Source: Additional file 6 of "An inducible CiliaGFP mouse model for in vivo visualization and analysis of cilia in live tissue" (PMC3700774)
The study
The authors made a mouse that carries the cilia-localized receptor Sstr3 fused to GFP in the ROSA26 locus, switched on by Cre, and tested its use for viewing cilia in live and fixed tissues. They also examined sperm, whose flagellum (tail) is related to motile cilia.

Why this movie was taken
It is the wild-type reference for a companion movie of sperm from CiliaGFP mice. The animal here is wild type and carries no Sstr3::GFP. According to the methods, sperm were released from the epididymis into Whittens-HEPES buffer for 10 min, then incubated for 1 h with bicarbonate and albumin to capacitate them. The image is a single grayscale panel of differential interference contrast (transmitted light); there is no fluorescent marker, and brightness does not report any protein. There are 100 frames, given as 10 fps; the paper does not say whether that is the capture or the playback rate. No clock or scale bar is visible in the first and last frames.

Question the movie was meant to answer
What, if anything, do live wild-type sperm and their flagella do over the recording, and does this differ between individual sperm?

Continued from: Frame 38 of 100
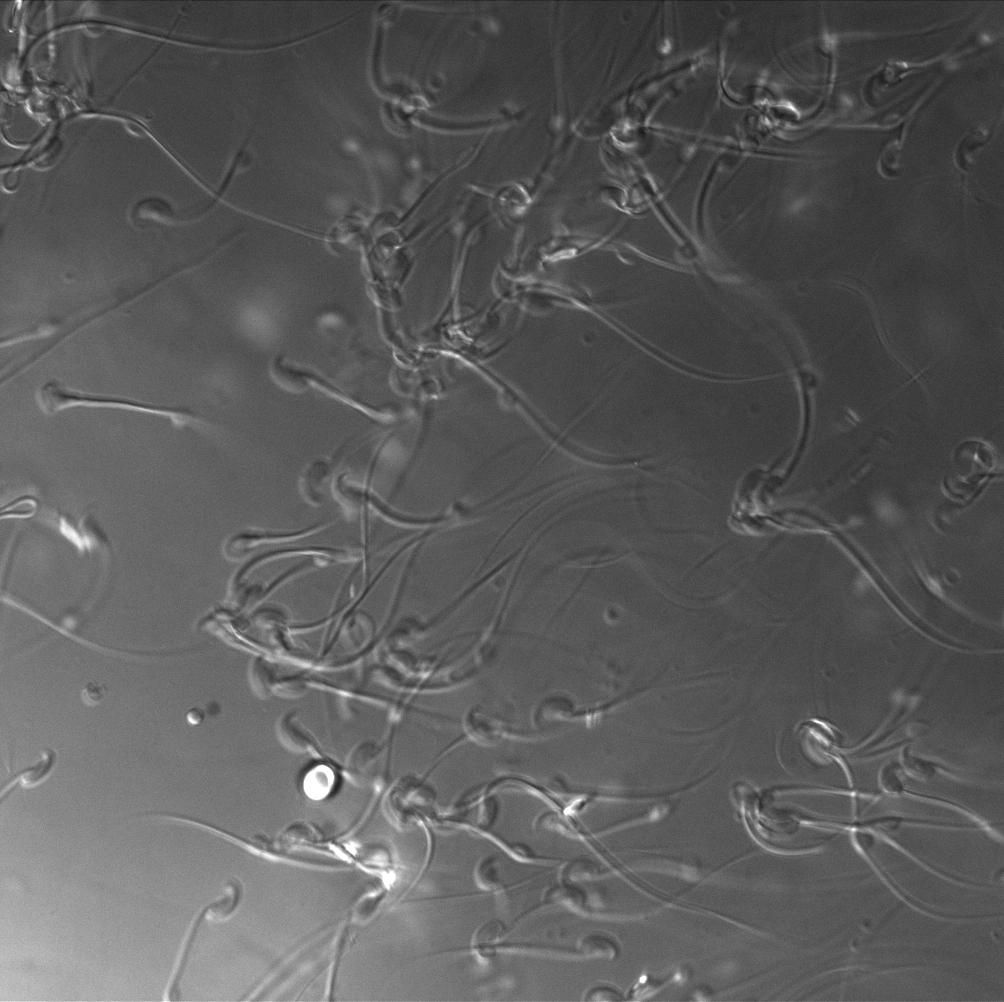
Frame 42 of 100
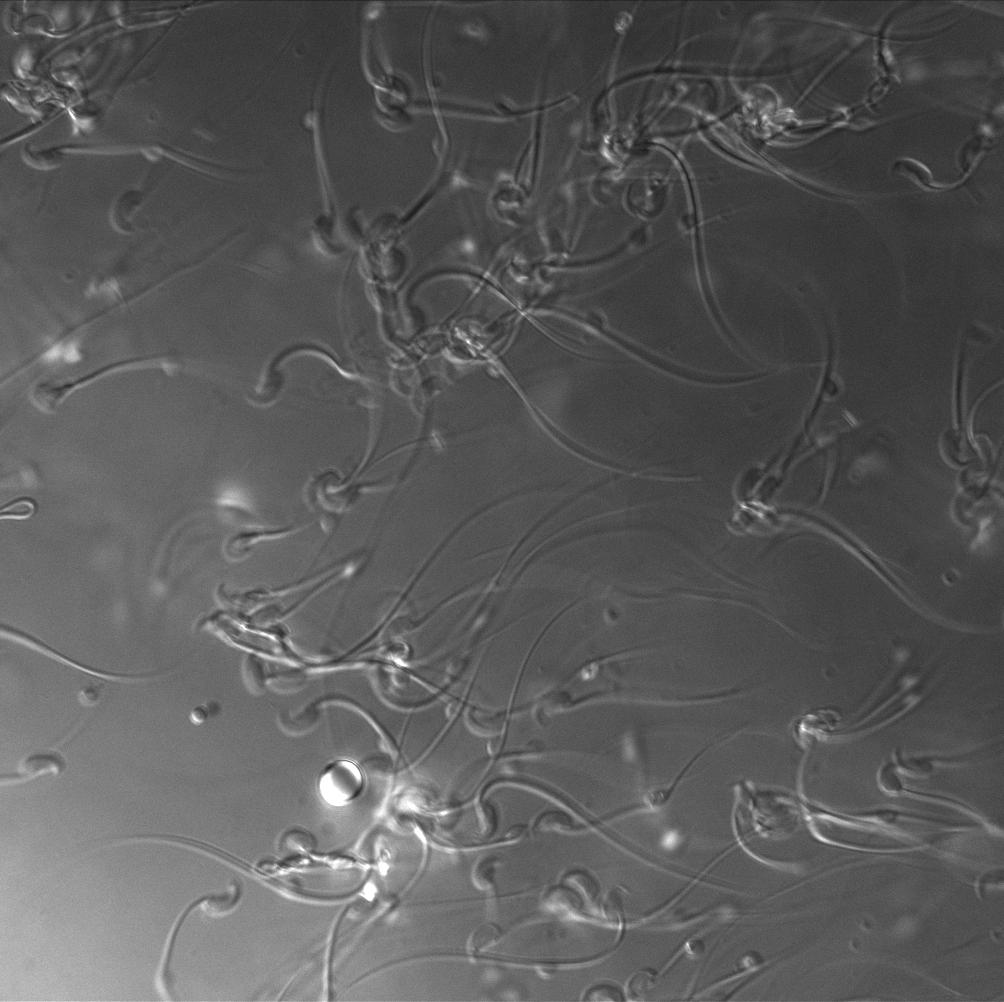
The held sperm keep beating but do not share one steady rhythm: the two-frame return belongs to particular cells and can slip. The tail rising from the isolated pair of heads swings outward in frames 38, 40 and 42 and back in 39 and 41, and a tail just beyond the drifting particle arches and leaves on the same frames. The lone sperm below the uppermost cluster curves in both 38 and 39, then resumes alternating, straight in 40 and 42 and curved in 41. The tethered sperm is straight in 38, arched in 39 and 40, straight again in 41 and arched in 42. Dynein switching in these cells has therefore either a slightly different frequency or an uneven beat; such sparse sampling cannot decide. Differing ATP supply or calcium could cause this, but neither is measured.

A sperm near the field's edge turns thin and edge-on in frame 40, then shows its hooked face, so rolling continues too. The hairpin remains closed after its active neighbour has gone.

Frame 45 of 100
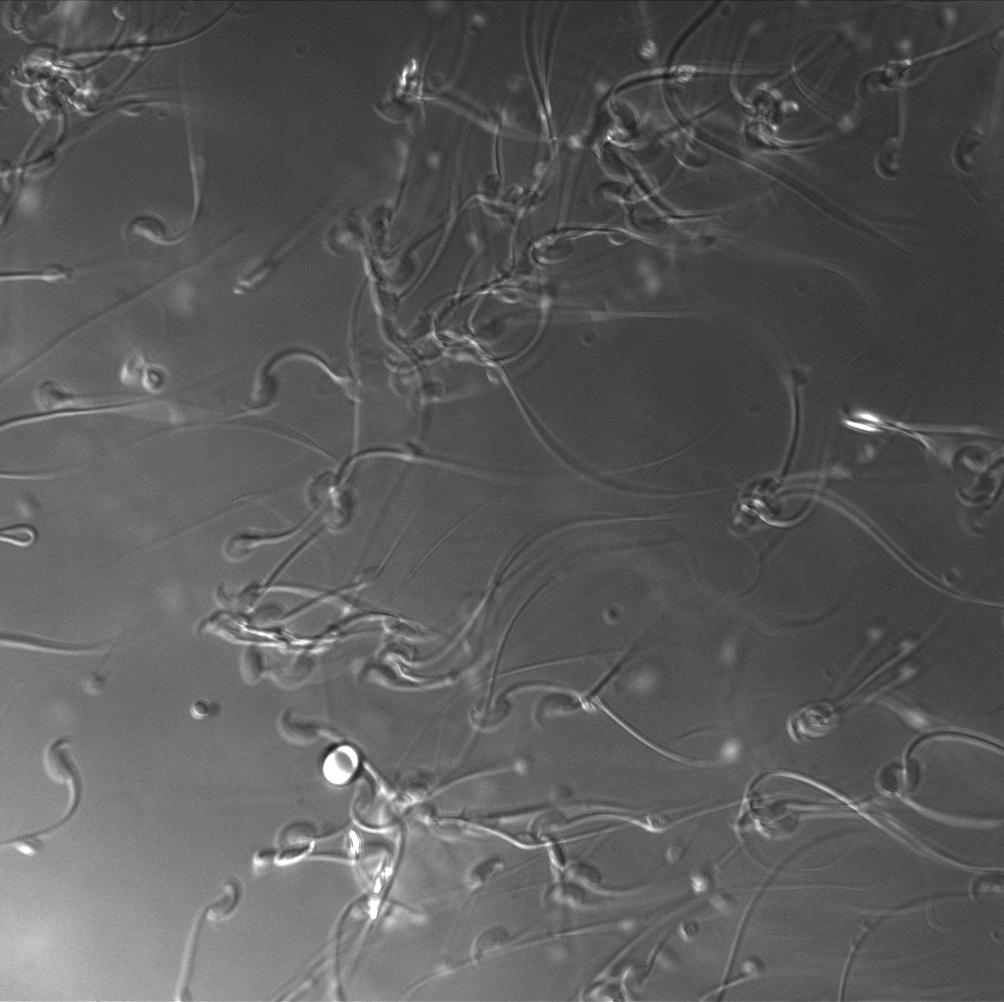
Held sperm keep beating, and neighbouring flagella now look more clearly set to different rhythms. The tethered sperm's midpiece is arched in frame 42, straight in 43, hidden behind the bright particle or out of focus in 44, and bent again in 45. With the arch already noted in 39 and 40, its "slip" now looks more like a return about every three frames, so a different beat frequency becomes likelier than an erratic beat, though few cycles are sampled. Meanwhile a lone sperm nearer the edge hooks its tail sharply behind the head in 43, straightens it in 44 and hooks it again in 45. Each axoneme is probably timing its own dynein switching.

In a sperm between the two lower groups, the midpiece goes from nearly straight to strongly arched, with an abrupt turn where the principal piece probably begins; a droplet there could contribute to the kink.

The edge hairpin shifts slightly along the edge without opening, pushed by stirred fluid or a neighbour, or moved by the part of its own cell outside the field.

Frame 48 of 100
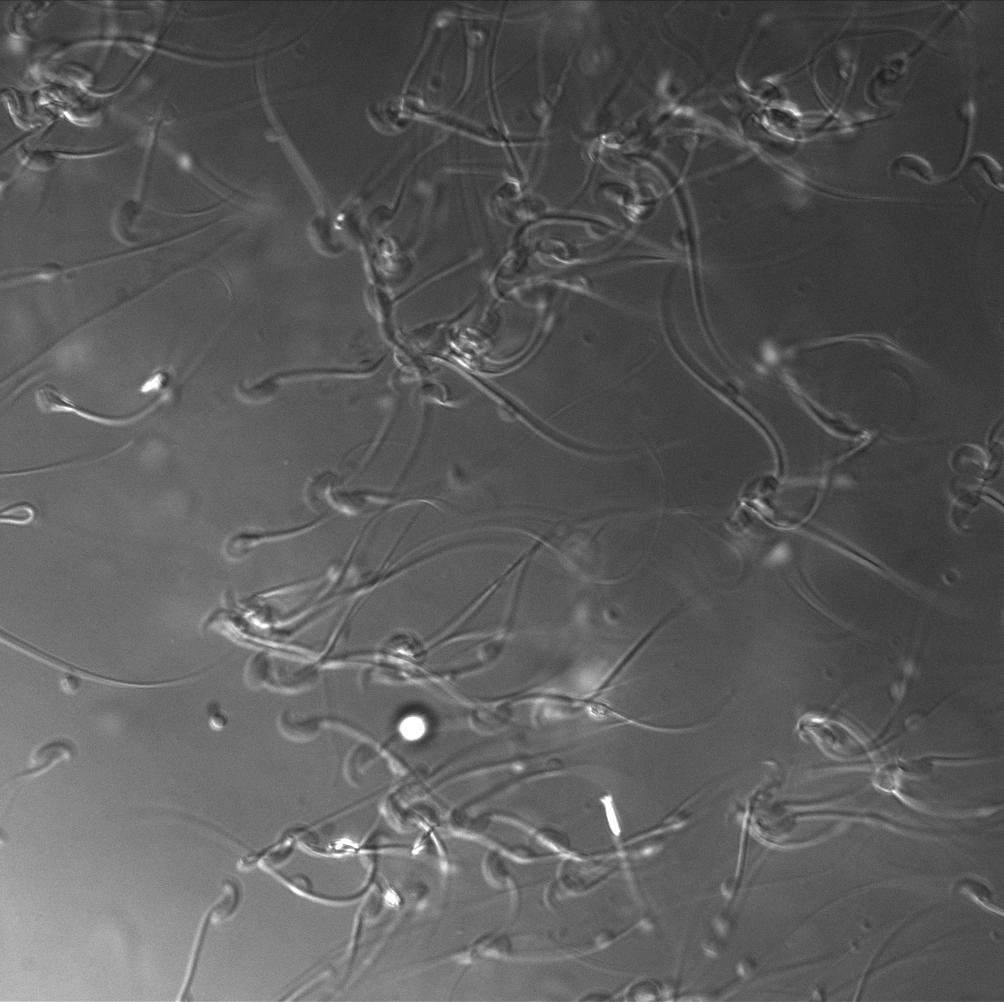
The held sperm keep beating, and different rhythms continue side by side. The tethered sperm, bent in frame 45, is straight in 46, lifts its midpiece in 47 and arches it in 48, so the return of about three frames holds for another cycle. Other cells keep steadier two-frame returns: the lone sperm near the edge hooks its tail again in 45 and 47, and the isolated pair's rising tail sweeps out in 46 and 48. Aliasing still hides the true frequency of each.

A free sperm, or probably two travelling together judging by the forked tails, advances heads-first past that pair at a fairly even step each frame while blurring. Flagellar thrust has probably carried it forward and out of focus. The bright particle moves much farther than the small one nearby, so held tails are probably stirring fluid locally, spending as flow the thrust that moves free cells. The hairpin shifts but stays closed.

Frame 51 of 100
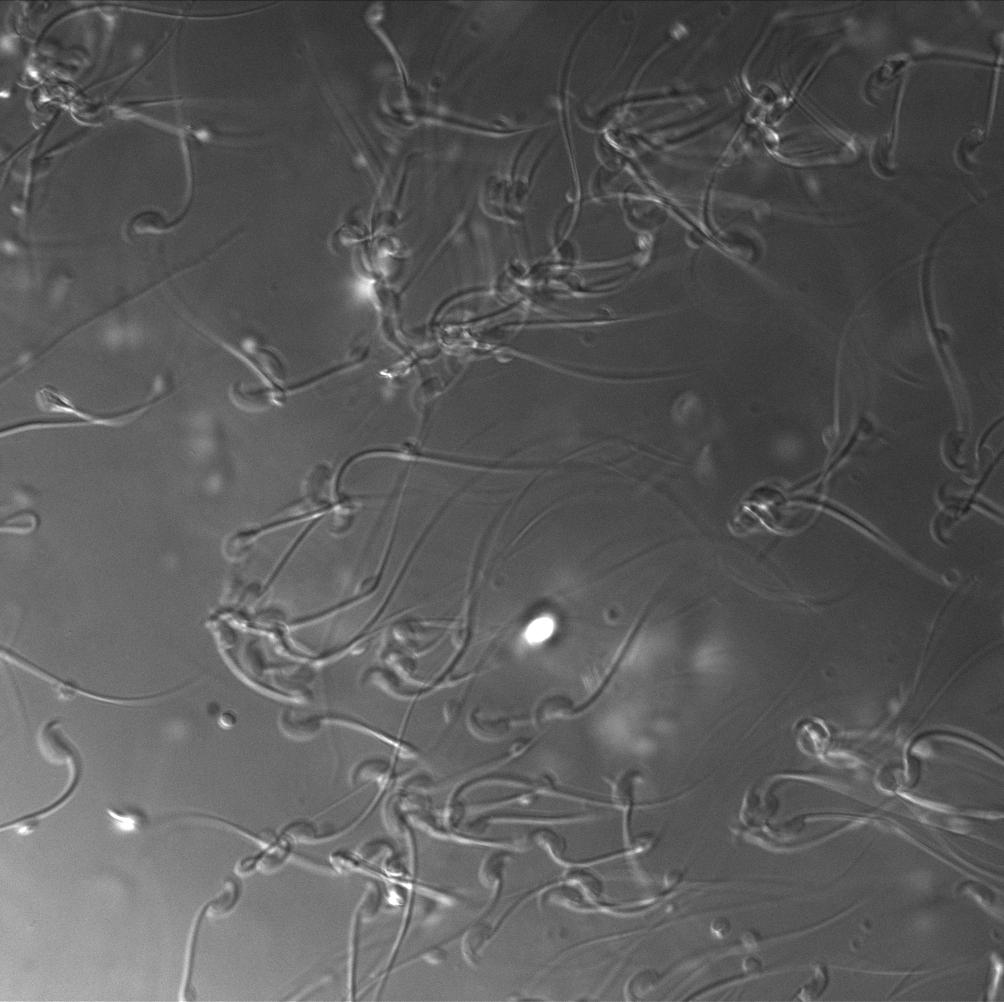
Several held sperm now keep a two-frame return, so dynein switching in their axonemes looks regular over this stretch. The tethered sperm arches its midpiece in frames 48 and 50 and is straight in 49 and nearly straight in 51. This follows its spell of three-frame returns, so its period probably lies between two and three frames or its beat is uneven. The isolated pair's tail sweeps out in 48 and 50 as well, while the lone sperm near the edge hooks its tail on the opposite frames, 49 and 51. This offset shows these cells differ in beat phase; their true frequency is still aliased.

The closed hairpin shifts back and forth by a small distance, also on alternate frames, barely changing shape. Neighbouring beats may rock it, but its own tail, mostly outside the field, could be beating too. The bright particle advances in uneven steps, fastest between 49 and 50, consistent with pulsed local stirring by flagella rather than steady flow.

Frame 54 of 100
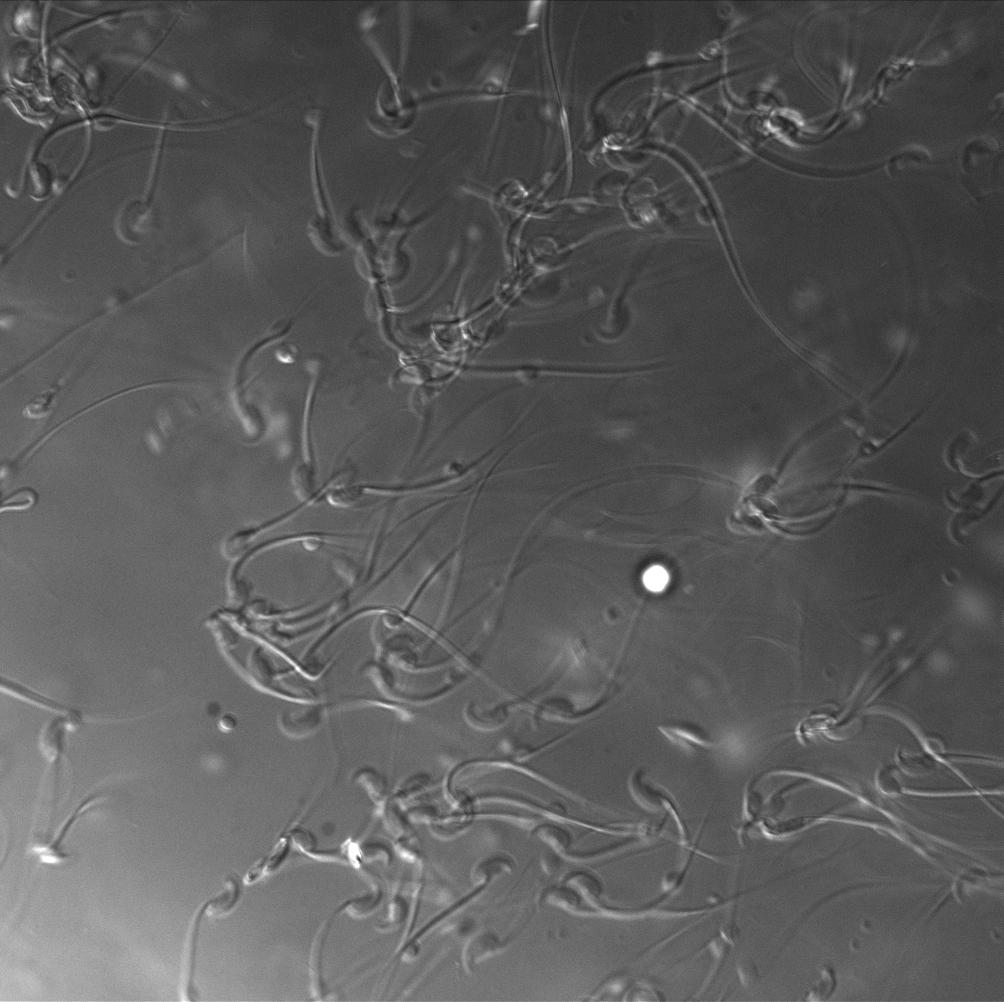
Neighbouring held sperm now differ sharply in flagellar behaviour, although they share the same medium. Below the bright particle, one head stays nearly fixed while its midpiece lies flat in frame 51, lifts almost straight in 52, arches deeply in 53 and drops by 54. A small body where the principal piece probably begins, perhaps a retained droplet, rides along with the bend. The adjacent sperm keeps much the same gentle curve in all four frames. Its dynein may be weakly active or arrested, but whole beats completed between frames would look identical.

Regular switching persists elsewhere, but not without slips. The lone sperm near the edge is hooked in 51 and 53 and straight by 54. The isolated pair's rising tail leans outward in 51, points upward in 52 and bows in 53, but in 54 it leans outward again instead of rising.

The bright particle reverses part of its course, then jumps farther, while a smaller particle nearby barely moves; this supports uneven local stirring by flagella. The hairpin is displaced but stays closed.

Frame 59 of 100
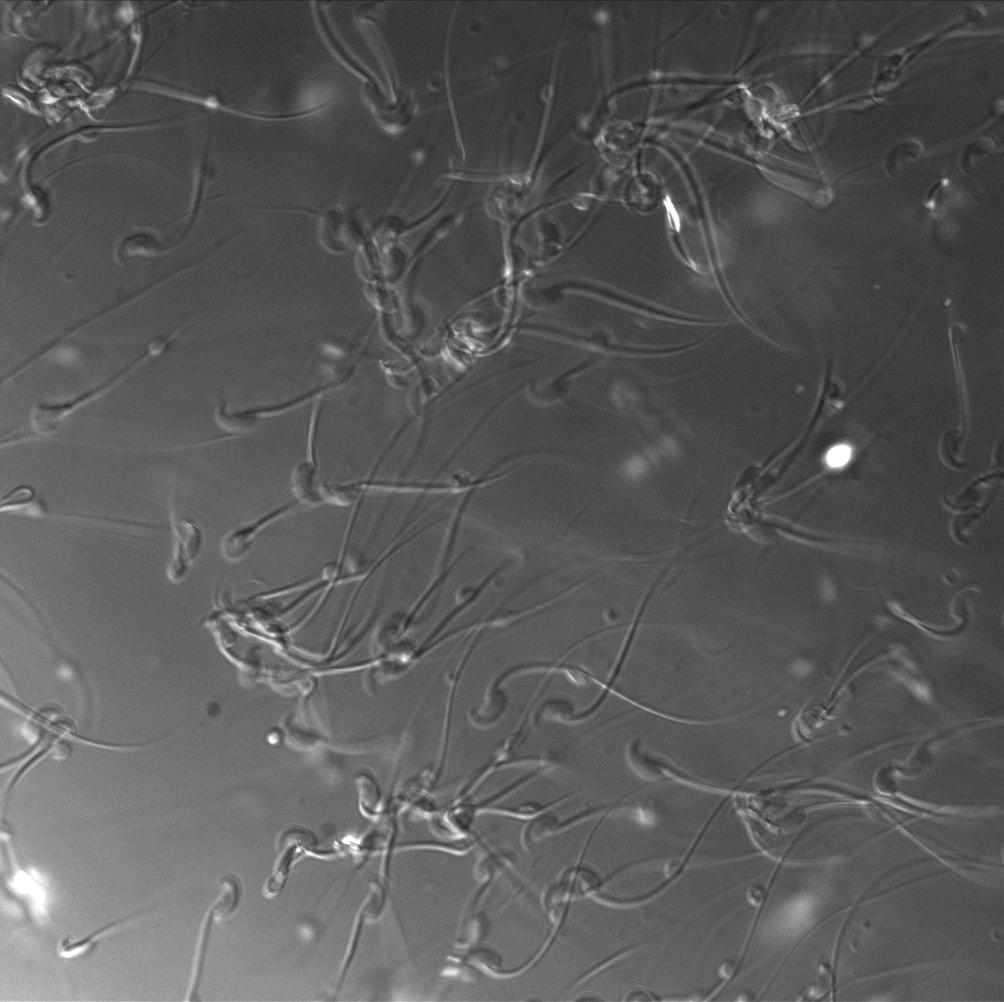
Free and held sperm again show two uses of the same motor. Near the group beside the bright particle, a probable single free sperm advances heads-first, turning from its thin edge to its hooked face, then edge-on again in frame 57 and face-on by 58. It therefore probably rolls as it swims, though one cell cannot be followed with certainty. Its steps shorten after 57, perhaps as it turns. A blurred cell moves about three head lengths between 56 and 59 with what looks like a closed loop in front, so a folded tail may not prevent travel, although drift is not excluded.

Among held cells, the lone sperm below the uppermost cluster keeps its tail straighter in 54, 56 and 58 and strongly curved in 55, 57 and 59. Its head rocks without travelling, a regular but still aliased return. The group beside the particle swings its tails while its heads stay put.

The bright particle passes that group in uneven steps. The smaller particle I compared it with does not move at all, so it is probably stuck to the glass and cannot rule out steady flow; another particle, rocking back and forth, still supports local stirring. The edge hairpin remains closed.

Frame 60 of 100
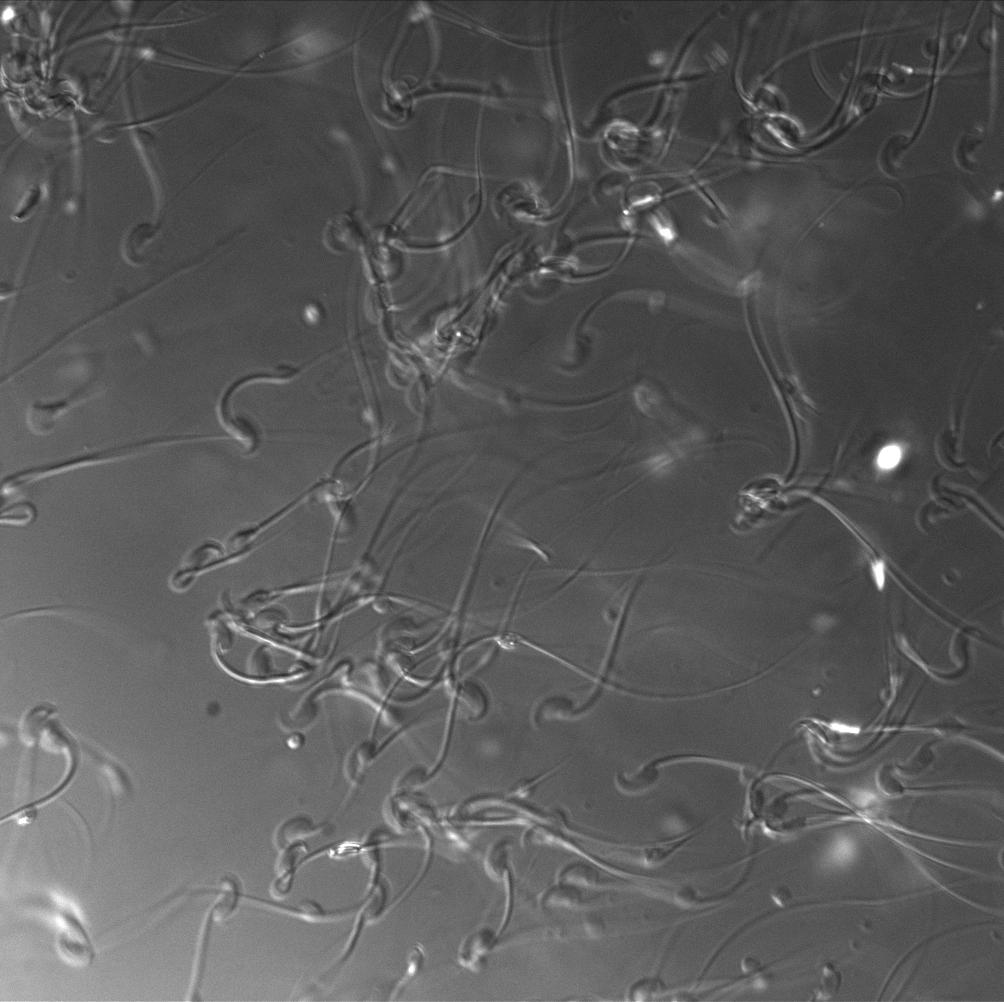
Held sperm keep throwing their flagella between opposing bends, and some heads now turn with them rather than staying passive anchors. In this one step, the sperm beside the lower group swaps a nearly straight midpiece for a strong arch while its hooked head pivots in place, as expected if dynein torque acts against a flexible tether. A lone sperm above the hairpin likewise goes from an almost straight midpiece to a deep hook behind its rocking head.

The sperm below the uppermost cluster straightens again, extending its two-frame return, still aliased. By contrast, a sperm near the field's centre keeps a similar gentle midpiece curve while a neighbouring tail shifts, so synchrony is not general.

The group beside the bright particle throws one tail into an S and another outward; the particle's next drift is compatible with stirring, or simply flow. The hairpin shifts but stays closed as another tail changes path beside it.

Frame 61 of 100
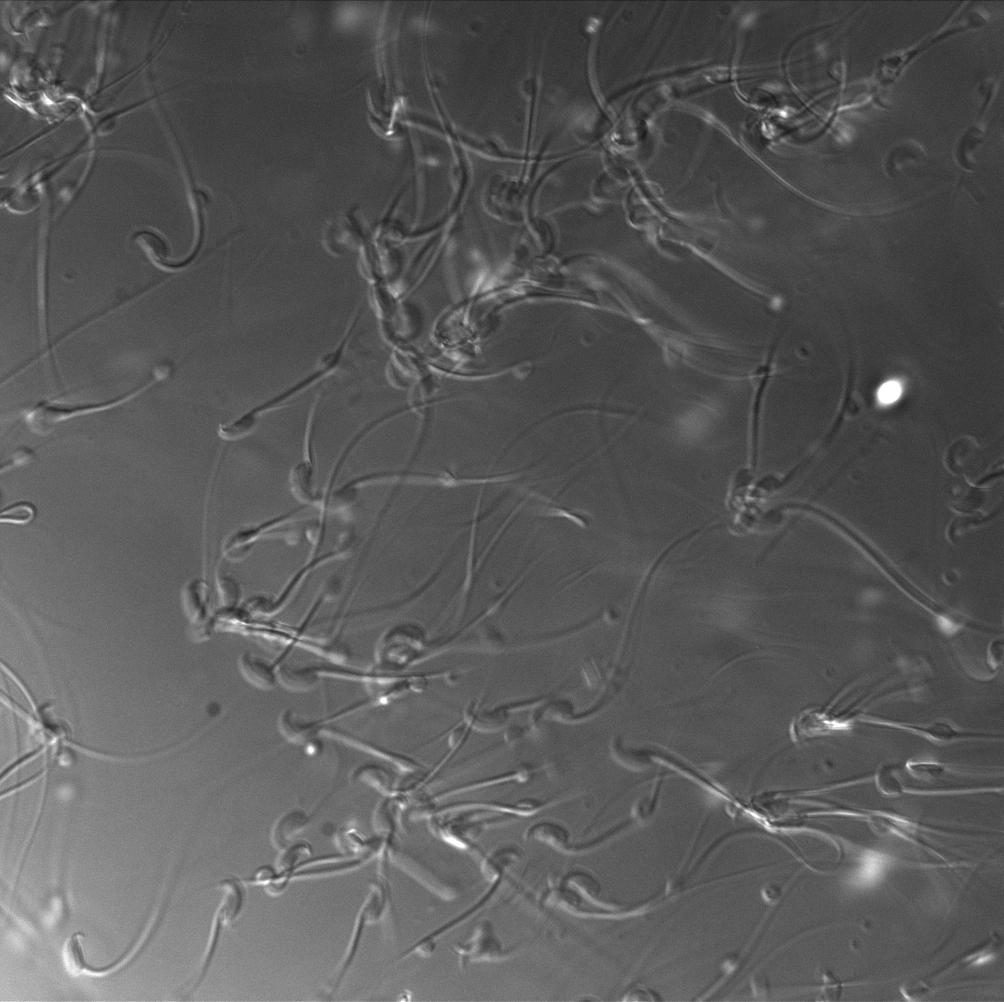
The held sperm reverse the bends they made one frame ago, so their dyneins are still switching sides. The sperm above the hairpin loses its deep hook and its midpiece is almost straight again, while the sperm beside the lower group exchanges its arch for a straight midpiece as its head pivots back. These quick reversals fit elastic tethering better than lasting reorientation. The sperm below the uppermost cluster curves strongly again, adding to its two-frame return, still aliased.

Cells within one cluster differ too. In the group near the bright particle, one tail gives up its S and stands with a straight midpiece up to a small body, probably a droplet near the annulus, whereas its neighbour keeps much the same outward arc. Adhering heads therefore do not force matching bends.

The bright particle moves again, consistent with stirring or flow. The hairpin barely changes despite this activity, as expected of a rigid tail.

